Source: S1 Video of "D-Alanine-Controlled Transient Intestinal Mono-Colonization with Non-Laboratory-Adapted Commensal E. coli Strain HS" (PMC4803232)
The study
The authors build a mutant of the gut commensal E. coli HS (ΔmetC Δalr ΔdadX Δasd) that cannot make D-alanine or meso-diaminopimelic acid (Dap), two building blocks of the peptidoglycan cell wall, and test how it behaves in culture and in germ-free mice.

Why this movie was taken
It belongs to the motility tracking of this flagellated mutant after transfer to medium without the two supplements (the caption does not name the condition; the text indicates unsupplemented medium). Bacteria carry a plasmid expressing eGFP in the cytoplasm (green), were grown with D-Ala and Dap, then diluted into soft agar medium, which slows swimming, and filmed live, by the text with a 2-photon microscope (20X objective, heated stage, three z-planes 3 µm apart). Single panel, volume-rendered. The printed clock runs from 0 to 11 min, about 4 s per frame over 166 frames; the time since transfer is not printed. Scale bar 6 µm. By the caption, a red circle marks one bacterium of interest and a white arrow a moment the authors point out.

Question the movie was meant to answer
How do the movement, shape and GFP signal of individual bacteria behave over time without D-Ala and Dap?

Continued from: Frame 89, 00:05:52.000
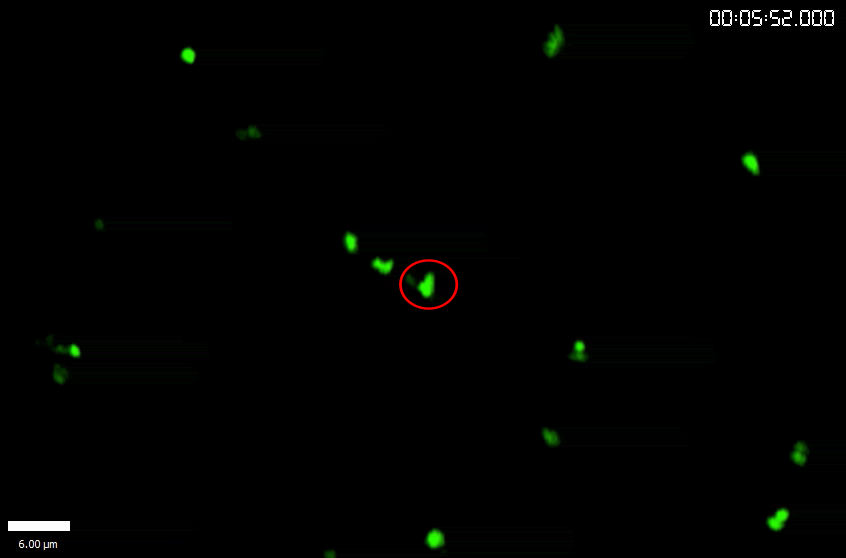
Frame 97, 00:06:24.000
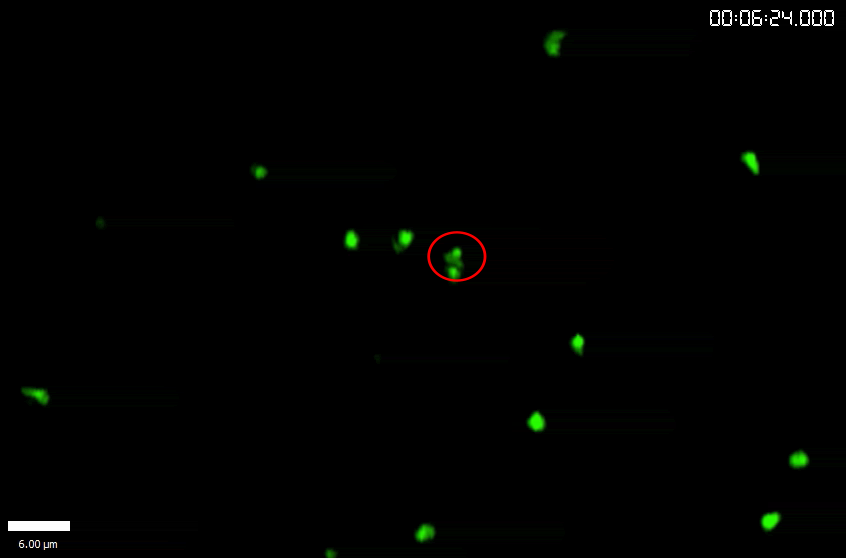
The circled bacterium does not keep up its run, so my case for active swimming there is weaker. It wanders in steps of about 1–2.5 µm and ends only 3.5 µm away, within Brownian range. Between 06:04 and 06:08 it moves down while the loose neighbour moves up, so no shared current carries them then. Its eGFP becomes dim and branched at 06:08, forms a bright two-lobed body by 06:20, then dims and splits again. The earlier recovery favours motion between plane scans over leakage; the last drop is too recent to judge.

A better swimmer is the elongated body at lower left. If it is one cell, it covers about 9 µm from 06:04 to 06:08, turns, travels back about 10 µm by 06:20 and pauses, which suggests its flagella are still powered.

The dimmed cell at upper left regains signal by 06:04, making defocus the better explanation. Both lower-right bacteria lose their two-lobed form, so those were not completed divisions. No cell visibly bursts.

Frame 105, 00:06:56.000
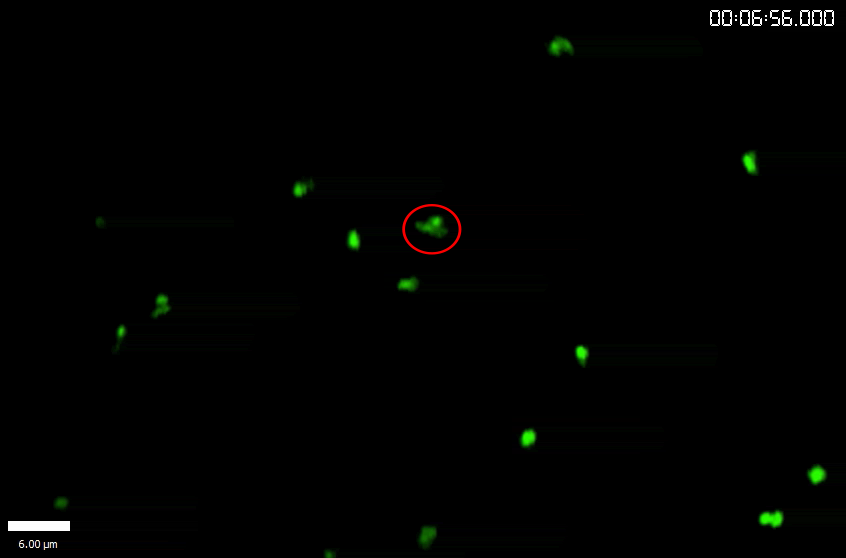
Two loose bacteria meet and part without lasting attachment, and both keep enough eGFP to argue against envelope failure. The circled cell's left neighbour drifts up to it by 06:36, and together they form one multi-lobed cluster at 06:40. By 06:44 two bodies are distinct, ending about 6 µm apart. Both cells were visible beforehand, so this is an encounter, not division, and their identities could have swapped. Overlap can therefore produce a many-lobed outline too.

The circled cell's eGFP was bright again by 06:28, which answers the drop I left open and favours motion or refocusing over leakage. At 06:56 it is dim and three-lobed again, with about 4 µm of net travel, within Brownian range.

At lower left, two elongated bodies at 06:40 are almost gone 4 s later, and two cells appear nearby at 06:56. Swimming through the slab probably explains this. The upper lower-right cell dims and recovers, while its partner becomes two-lobed, single, then two-lobed again, so neither leakage nor completed division is shown.

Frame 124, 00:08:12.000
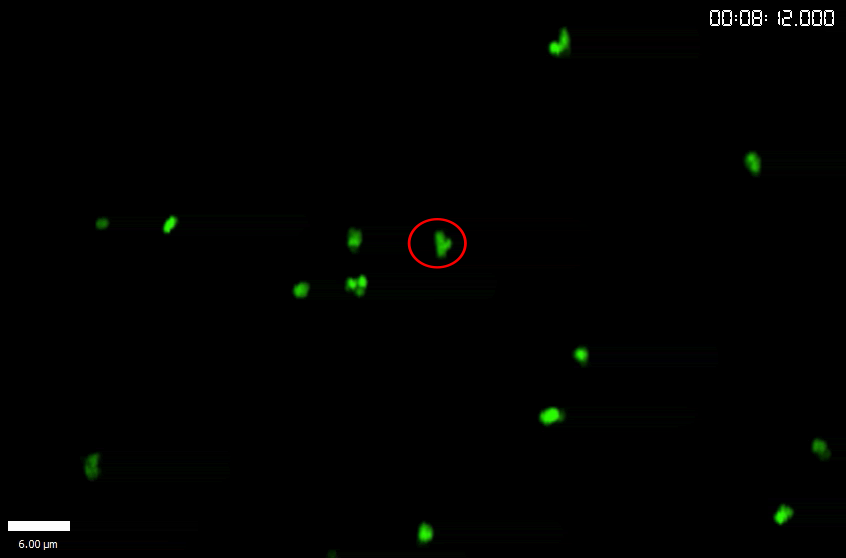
The circled bacterium becomes trapped without losing its eGFP. From about 07:00 its shifts fall from roughly 1 µm per frame to 0.3–0.4 µm, within a frame or two, and stay there. In hydrogel packings, swimming *E. coli* alternate like this between hops and traps, turning in place until they escape (PMC6502825); sticking to the agar or loss of motor drive would also fit. Its outline stays broad, dim and lobed from 06:56 to 08:00. With so little travel, motion between plane scans explains those lobes less well, which reopens the possibility of real deformity such as wall bulging. By 08:12 it is a narrower, brighter V, and its overall area has not grown, which argues against progressive ballooning.

Its eGFP signal drops by about a third at the stall. The trapped neighbour also dims, if less, so a shift in focus may contribute and leakage is not shown.

Two loose cells gather beside the trapped neighbour by 07:20, then shift left about 3–4 µm while it and the circled cell stay put; neither forms a lasting attachment, and their identities may have swapped.

The lower-left pair is gone by 07:08, and a bright rod appears at upper left by 08:12, so some bacteria probably still swim. The cell above bottom centre is two-lobed at 07:36 but single by 07:48, so it did not complete a division. No cell visibly bursts.

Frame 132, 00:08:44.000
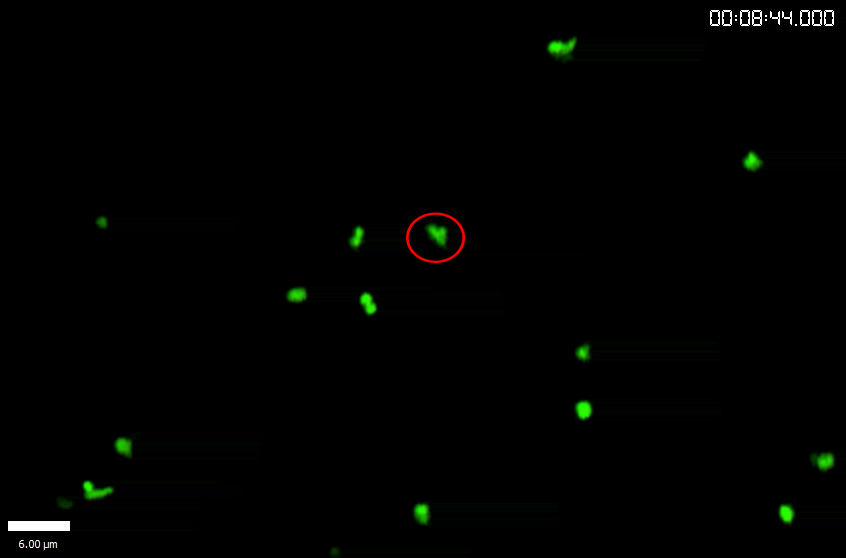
The circled bacterium stays nearly still while keeping a forked outline, so part of its deformity may be real. It ends within about 1 µm of its start, yet its long arm and right-hand side lobe recur in much the same orientation for 32 s. My reliance on motion between plane scans fits this stretch less well. A mid-cell bulge or branch in a wall starved of D-Ala and Dap would look like this, but so would two attached cells or repeated wriggling in place. Retained eGFP argues against lysis. The top tapered cell also keeps a bright body with an arm, though its angle shifts.

In contrast, a loose cell to the lower left of the circled one goes from three-lobed to dim, then to a bright two-lobed body by 08:40, so its lobes were not fixed.

The bright upper-left rod is gone by 08:16. At lower left, an elongated, bent cell by 08:44 may be one seen about 7 µm away 4 s earlier, suggesting that some flagella remain powered.

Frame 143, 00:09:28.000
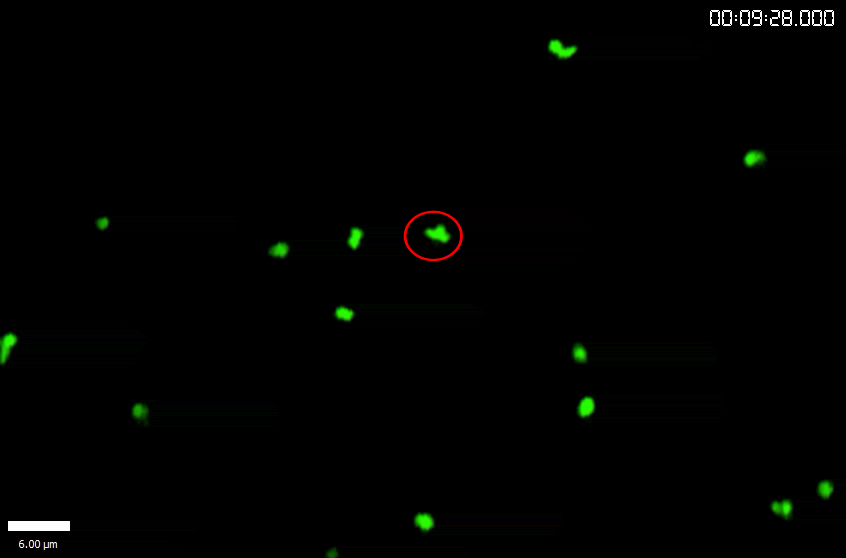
The circled bacterium remains held in the agar and now recovers its full eGFP signal. The third it had lost when it stalled is back by 09:28, so that dimming was not lasting leakage and its inner membrane probably still holds. It ends within about 1 µm of its start yet stays forked or three-lobed for another 44 s, which strengthens the case for lasting deformity. Its arms shift between Y-, T- and tripod-like arrangements, as a turning bulged or branched body might show, but two attached cells or wriggling between plane scans remain possible. The trapped neighbour stays a rod, so any deformity is not shared by every cell.

The top tapered cell keeps its body-and-arm form, straightens at 09:20, then bends again, so part of that shape is orientation.

The loose cell below is two separate spots at 09:12 but one compact body 8 s later, so this was not division. Its left neighbour dims and recovers, as refocusing would produce. The lower-left compact cell remains dim, possibly from defocus or leakage.

The elongated lower-left swimmer is gone by 08:52. A bright tapered cell is at upper left only at 08:48, and another appears at the left edge by 09:28, so some flagella probably remain powered.

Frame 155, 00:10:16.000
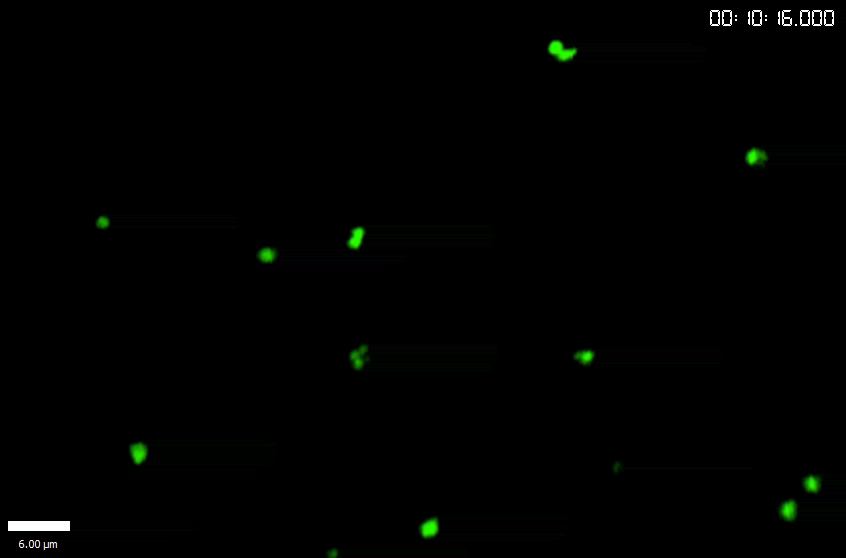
The circled bacterium loses all detectable eGFP within one 4 s step, making it the strongest candidate for lysis so far, though escape fits at least as well. At 09:48 it is still bright and three-lobed; at 09:52 nothing remains there, and it has not returned by 10:16. If wall failure let turgor rupture the membrane, soluble eGFP would diffuse away within seconds, leaving no bright body. However, in β-lactam-treated *E. coli* a bulge swells for minutes before it bursts (PMC8372035), and this cell neither swelled nor dimmed while stalled. Trapped *E. coli* in hydrogel packings turn in place, then hop away (PMC6502825), and its shifting outline and abrupt loss would fit such an escape from the slab. No burst or remnant is seen. The trapped neighbour stays bright, excluding general bleaching or a focus shift.

By contrast, the lower cell right of centre brightens until 10:00, then drifts about 4 µm and nearly fades in 16 s, so defocus or leakage is possible. The lower-left compact cell is bright again by 09:44, making defocus the better reading of its earlier dimming. An elongated cell near the left edge, seen only at 10:08, suggests that some bacteria still swim.

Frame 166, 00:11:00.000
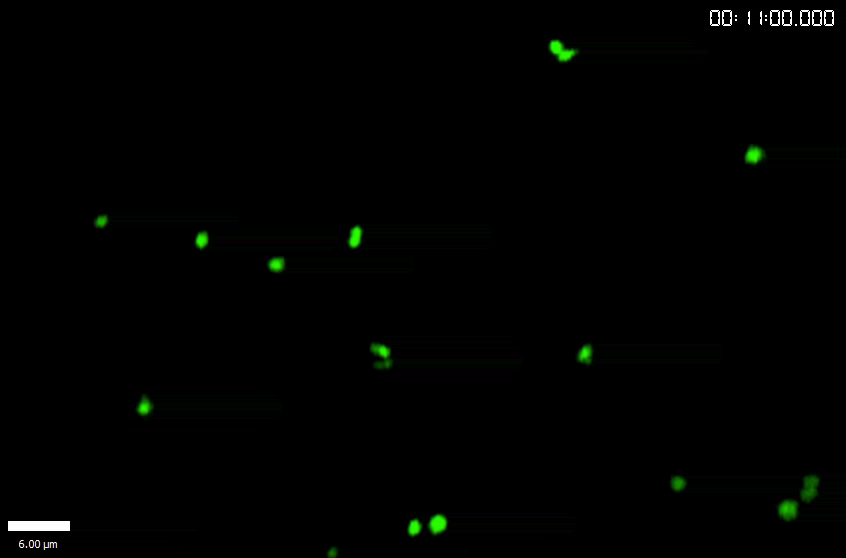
The bacteria end the movie mostly with eGFP retained, so most envelopes probably still hold protein without new D-Ala or Dap. The circled bacterium does not reappear beside its trapped neighbour, so lysis remains possible. However, a bright compact cell appears about 15 µm to that neighbour's left by 11:00, with no source 4 s earlier. It could be the circled cell or another, and such arrivals keep departure from the slab at least as likely.

The faded cell right of centre is bright again by 10:44, and the lower-left cell dims, then recovers by 11:00, both favouring defocus over leakage. The loose cell below the trapped neighbour goes from three-lobed to compact by 10:40, then splits into two pieces, so its lobes are not fixed bulges. In contrast, the top cell holds a round body with a bent arm, nearly motionless, throughout these 44 s. Motion between plane scans cannot make so steady a shape, so it is probably real: a bulged cell or an attached pair.

A second bright body joins the bottom-centre cell within 4 s, probably by moving into view rather than by division.

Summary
These *E. coli* HS mutants cannot make the D-Ala and Dap that cross-link peptidoglycan. Growth without them should weaken the wall until turgor bulges or bursts the cell. eGFP reports whether each membrane still retains cytoplasm, and swimming implies that the membrane still powers flagella.

Over 11 min most cells kept their eGFP. About ten were visible at 00:00 and about fifteen at 11:00, although cells entered and left the slab. Some stayed almost in place, others wandered with a typical shift of about 1 µm per 4 s, and a few probably swam, notably at 02:12–02:16, 04:32–04:36, 05:20–05:24 and 06:04–06:20. The circled cell travelled about 32 µm rightward between 00:32 and 03:44, more than diffusion explains, though nearby loose cells moved the same way, so a local current may have helped. It made a last quick move of about 7.5 µm between 05:44 and 05:52. Its outline repeatedly became lobed and recovered, largely consistent with motion between plane scans. At about 07:00 it stopped abruptly and stayed trapped and misshapen. Its eGFP fell by a third and recovered by 09:28, then it vanished between 09:48 and 09:52. Dimming elsewhere usually reversed, favouring defocus over leakage. No burst was seen.

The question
The movie answers partly. Movement is clearest: trapped and wandering cells coexist with probable swimmers (02:12–02:16, 05:20–05:24, 06:04–06:20), so starvation had not stopped all motility. The eGFP answer is also fairly good: most cells retain it to 11:00, and the recoveries at 01:44, 03:36 and 09:28 exclude leakage as the cause of those losses, although many cells saturate the display, so small losses would be hidden. Shape is unresolved. The circled cell's lobes reverse early (05:12–05:24), but persist while it is held at 07:00–09:48, when bulging, an attached pair or wriggling could explain them. Its disappearance by 09:52 could be lysis or departure. Without a supplemented control or the time since transfer, none of this can be attributed to missing D-Ala and Dap.

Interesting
1. The circled cell's shifts fall from about 1 µm to 0.3–0.4 µm per frame at 07:00, and it is gone within 4 s at 09:52, without swelling or dimming first. In hydrogel packings swimming *E. coli* alternate between hops and traps (PMC6502825), so it may have been trapped and then escaped. Confidence in the arrest is high, in escape over lysis moderate to low. Test it with a deeper, faster image stack and a dye that enters only burst cells.

2. The top cell changes from tapered (00:00) to a round body with an arm, held almost unchanged from 09:24 to 11:00 apart from slight pivoting. It may be a local bulge or an attached pair. Confidence in the form is fairly high, but in wall failure low. Fast, high-resolution 3D imaging with membrane and DNA stains would separate these; osmotic protection should reduce turgor-driven bulging.

3. Fast and nearly immobile cells coexist. Flagellation, membrane energy or agar trapping could differ between cells. Confidence that their movement differs is fairly high, in the cause low. Compare flagellar staining and a membrane-potential dye in tracked cells, using non-flagellated and supplemented controls. The trapped neighbour should not be read as growing: it stays about 1.4–1.5 µm long until about 08:05, then reaches 2 µm within about 40 s and stops, as a tilting rod would.

